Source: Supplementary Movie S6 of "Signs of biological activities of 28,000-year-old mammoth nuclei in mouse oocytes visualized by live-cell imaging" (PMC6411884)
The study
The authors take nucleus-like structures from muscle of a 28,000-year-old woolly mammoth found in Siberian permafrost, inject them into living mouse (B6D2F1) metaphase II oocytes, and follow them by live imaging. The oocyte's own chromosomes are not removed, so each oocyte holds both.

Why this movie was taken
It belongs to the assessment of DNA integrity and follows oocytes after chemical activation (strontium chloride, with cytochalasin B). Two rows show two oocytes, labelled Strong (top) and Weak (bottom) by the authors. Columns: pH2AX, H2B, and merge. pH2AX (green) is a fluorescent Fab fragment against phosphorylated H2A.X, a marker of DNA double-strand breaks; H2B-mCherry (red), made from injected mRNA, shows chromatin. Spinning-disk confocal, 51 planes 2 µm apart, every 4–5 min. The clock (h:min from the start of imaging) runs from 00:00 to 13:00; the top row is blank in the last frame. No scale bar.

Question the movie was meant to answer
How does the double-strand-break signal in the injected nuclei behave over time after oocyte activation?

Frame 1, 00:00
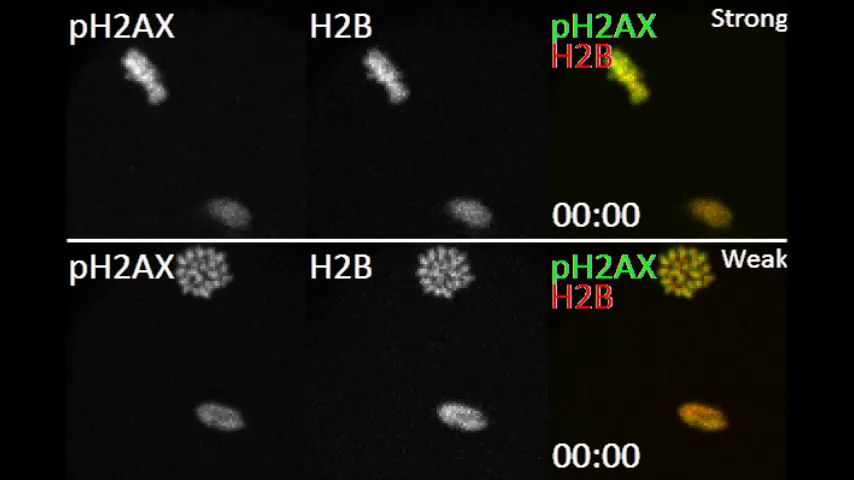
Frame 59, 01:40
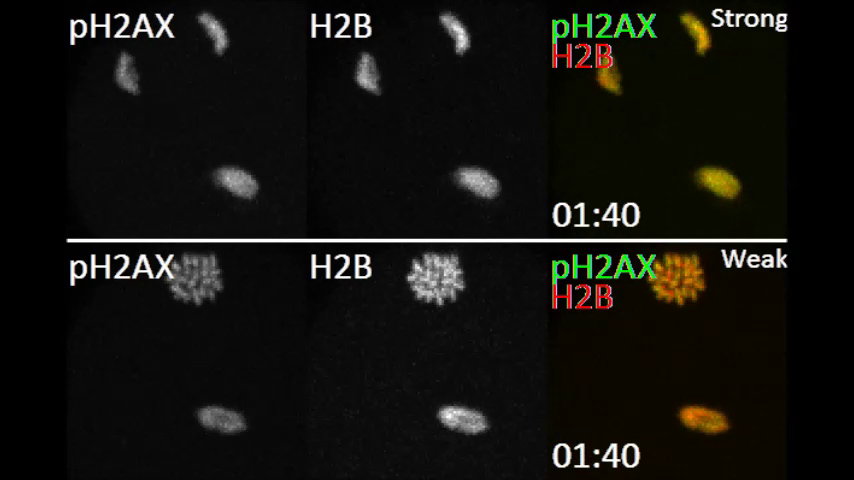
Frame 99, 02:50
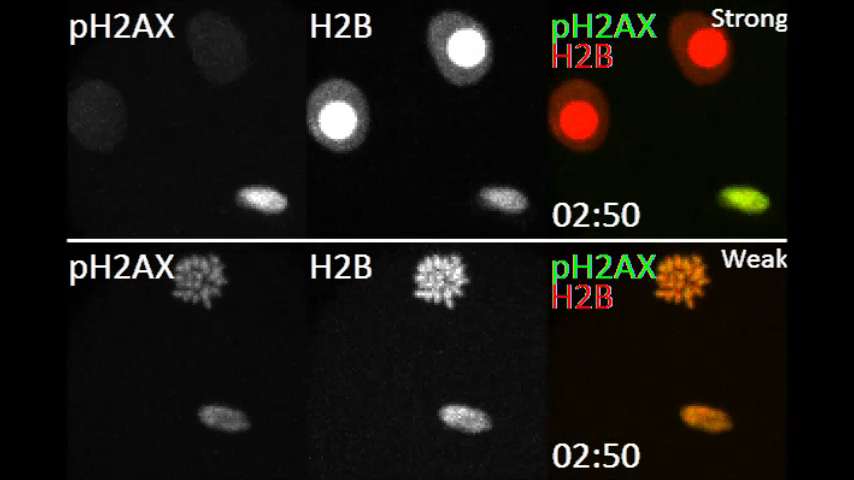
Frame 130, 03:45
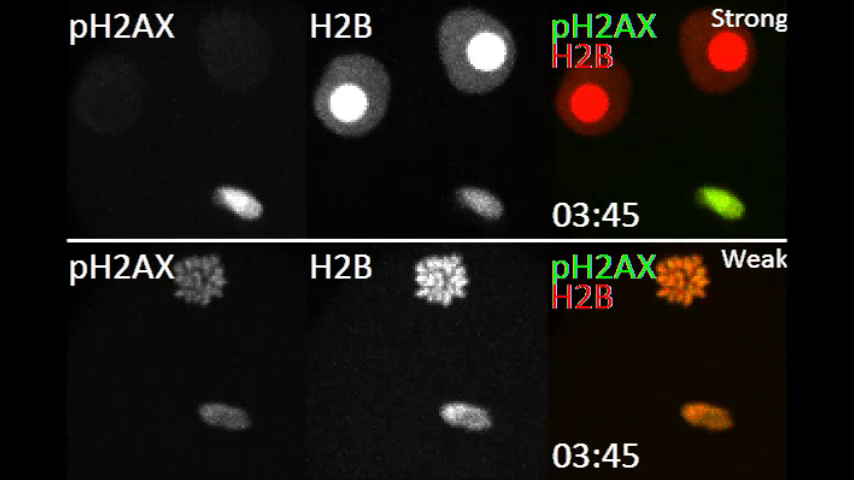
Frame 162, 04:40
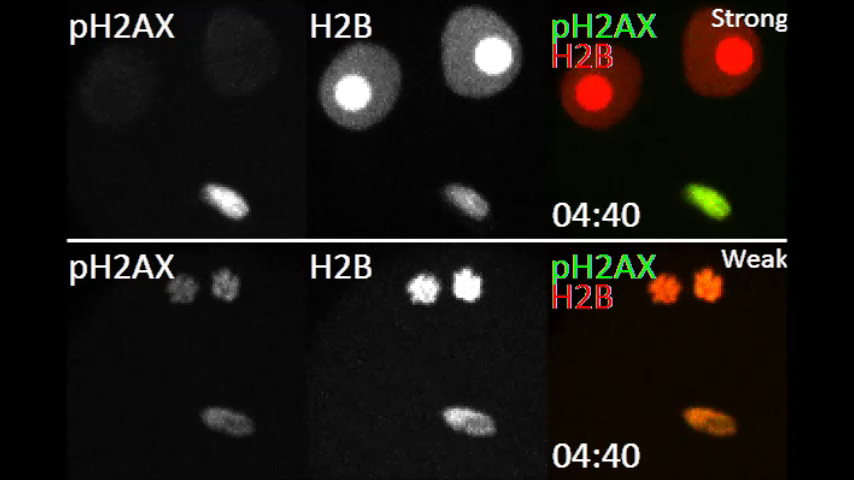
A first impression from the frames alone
The mammoth pH2AX signal rises selectively just as the mouse nuclei begin importing, not at anaphase. Frames: from about 01:50 to 03:15 the mammoth nucleus gains pH2AX while its H2B stays nearly flat. In the same window the mouse nuclei swell, cytoplasmic H2B drains into them and their own pH2AX thins. The earlier gain came largely in step with H2B. Inference: interphase entry may switch on break signalling on ancient chromatin, for example when M-phase kinases that restrain repair-factor recruitment decline. M-phase restraint of parts of the break response is known in other cells. Alternatively, Fab released from mouse chromatin could redistribute to free sites. The close link to pronuclear formation is the part the background does not predict.

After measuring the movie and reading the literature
Mammoth break signal climbs as mouse pronuclei form
In one mouse egg, the DNA-break signal on an injected mammoth nucleus starts a steep climb just as the egg's own nuclei re-form; the paper already plots this climb, and its cause is untested.

What could not be tested comes first. There is no control Fab, no inhibitor, no raw 3D data and no other opened movie with this probe after activation. The cause of the rise is therefore open, and the strong timing claim rests on one oocyte of two.

Seen. In the Strong oocyte, summed pH2AX on the mammoth nucleus rose from 100k at 01:42 to 163k at 02:42 while H2B went from 115k to 123k; the ratio reached about 1.5 by 03:15 and stayed near there. The bend is at 1.70-1.77 h whichever fit window is used, and mouse nuclear swelling is at 1.72-1.75 h. Mouse plates had separated by 0.26 h, so the bend is about 1.5 h after anaphase, though blank frames hide 00:20-00:35. Steady green cytoplasm, flat area and late clipping argue against artefact.

Seen, against a general rule. In the Weak oocyte the ratio turns at 5.50-5.69 h, before mouse swelling at 6.20 h and 1.1 h after anaphase. The rebound is about 21%, H2B rises soon after, and a dip with partial recovery at 4.0 h, before anaphase, shows the ratio can wobble by about 10% for other reasons. Neither anaphase nor import gives the same lag in both oocytes.

Inferred. Fab moving from mouse to mammoth fits poorly, because by 02:30 the mammoth had gained 46k against a mouse loss of about 5k, but by 03:12 the two amounts are of the same order and display images cannot close the balance. Better Fab access is not excluded. The proposed M-phase restraint acts downstream of H2A.X phosphorylation in body cells, and in movie S5 another mammoth nucleus gains pH2AX together with H2B during metaphase. The signal is raised, not switched on.

Known. The source plots this very nucleus in Fig. 4i and its Movie S6 caption says breaks increased 'during pronuclear formation'. Fig. 3 does not show the experiment; supplementary images could not be displayed, only legends. Damaged sperm likewise keeps gamma-H2AX in its own pronucleus. What remains new is the close match of the bend to mouse nuclear import in one oocyte. The wider idea, that the damage index partly follows cell-cycle state, I put at 25%.

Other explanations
1. Fab released from mouse chromatin moves to the mammoth nucleus (about 15%).
For: mouse green thins in the same hour; by 03:12 it has lost 43k (124k to 81k), the same order as the mammoth gain of 67k.
Against: by 02:30 the mammoth had gained 46k and the mouse had lost about 5k; cytoplasmic green did not rise. In Weak, mouse (138k to 88k, 1-5.6 h) and mammoth signals fell together.
Limit: flattened display images, unknown gamma; not a true mass balance.

2. Easier Fab access to existing phospho-H2A.X (about 18%).
For: no control Fab.
Against: area flat, no matching H2B jump; core and rim ratios both rise (core 0.83 to 1.50, rim 0.87 to 1.66).

3. Focus, bleaching or display scaling (about 5%). Against: H2B in the same mask and cytoplasmic green steady, and the paper's 3D index shows the same rise.

4. Denominator effect of H2B draining away (about 3% for the main rise). Against: raw pH2AX rose 63% while H2B was flat. It does add to the ratio after 02:40.

5. New breaks or a course peculiar to this damaged nucleus, coinciding with import by chance (about 4%; untested). For: only 1 of 2 oocytes shows a rise of this size.

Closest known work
Nearest: PMC6411884, the source (opened): same nucleus, rise plotted in Fig. 4i and captioned 'during pronuclear formation'. Left as new: only the precise match of the bend to mouse swelling and import in one oocyte, and the check against Fab redistribution.

PMC3576397 (opened in passages): damaged mouse sperm; paternal pronuclei gamma-H2AX positive 5 h after fertilization, maternal negative. Same: signal confined to the damaged genome. Differs: fixed stage, true pronucleus.

PMC11094039 (opened in passages): irradiated zygotes form gamma-H2AX foci within minutes; cites a climb in the paternal pronucleus towards S phase. Differs: G2 irradiation, no foreign nucleus.

PMC4270212 (opened in passages): review; gamma-H2AX forms in M phase, downstream factors load at exit.

Listing only, not opened: PMC9037036, PMC5161750, PMC6751209.

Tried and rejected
A shared lag after anaphase as the better clock: dropped, lags are 1.5 and 1.1 h. Weak as a second full case: dropped, it turns before import and a comparable wobble occurs at 4.0 h. Weak as a clean negative: also dropped. Denominator artefact, clipping, focus drift: do not explain the main rise. Separate thresholds per channel: replaced by one shared mask. Strict Fab mass balance: not possible on display images. S5 as replicate: no activation, used only as M-phase reference. S2 and S4: no pH2AX.

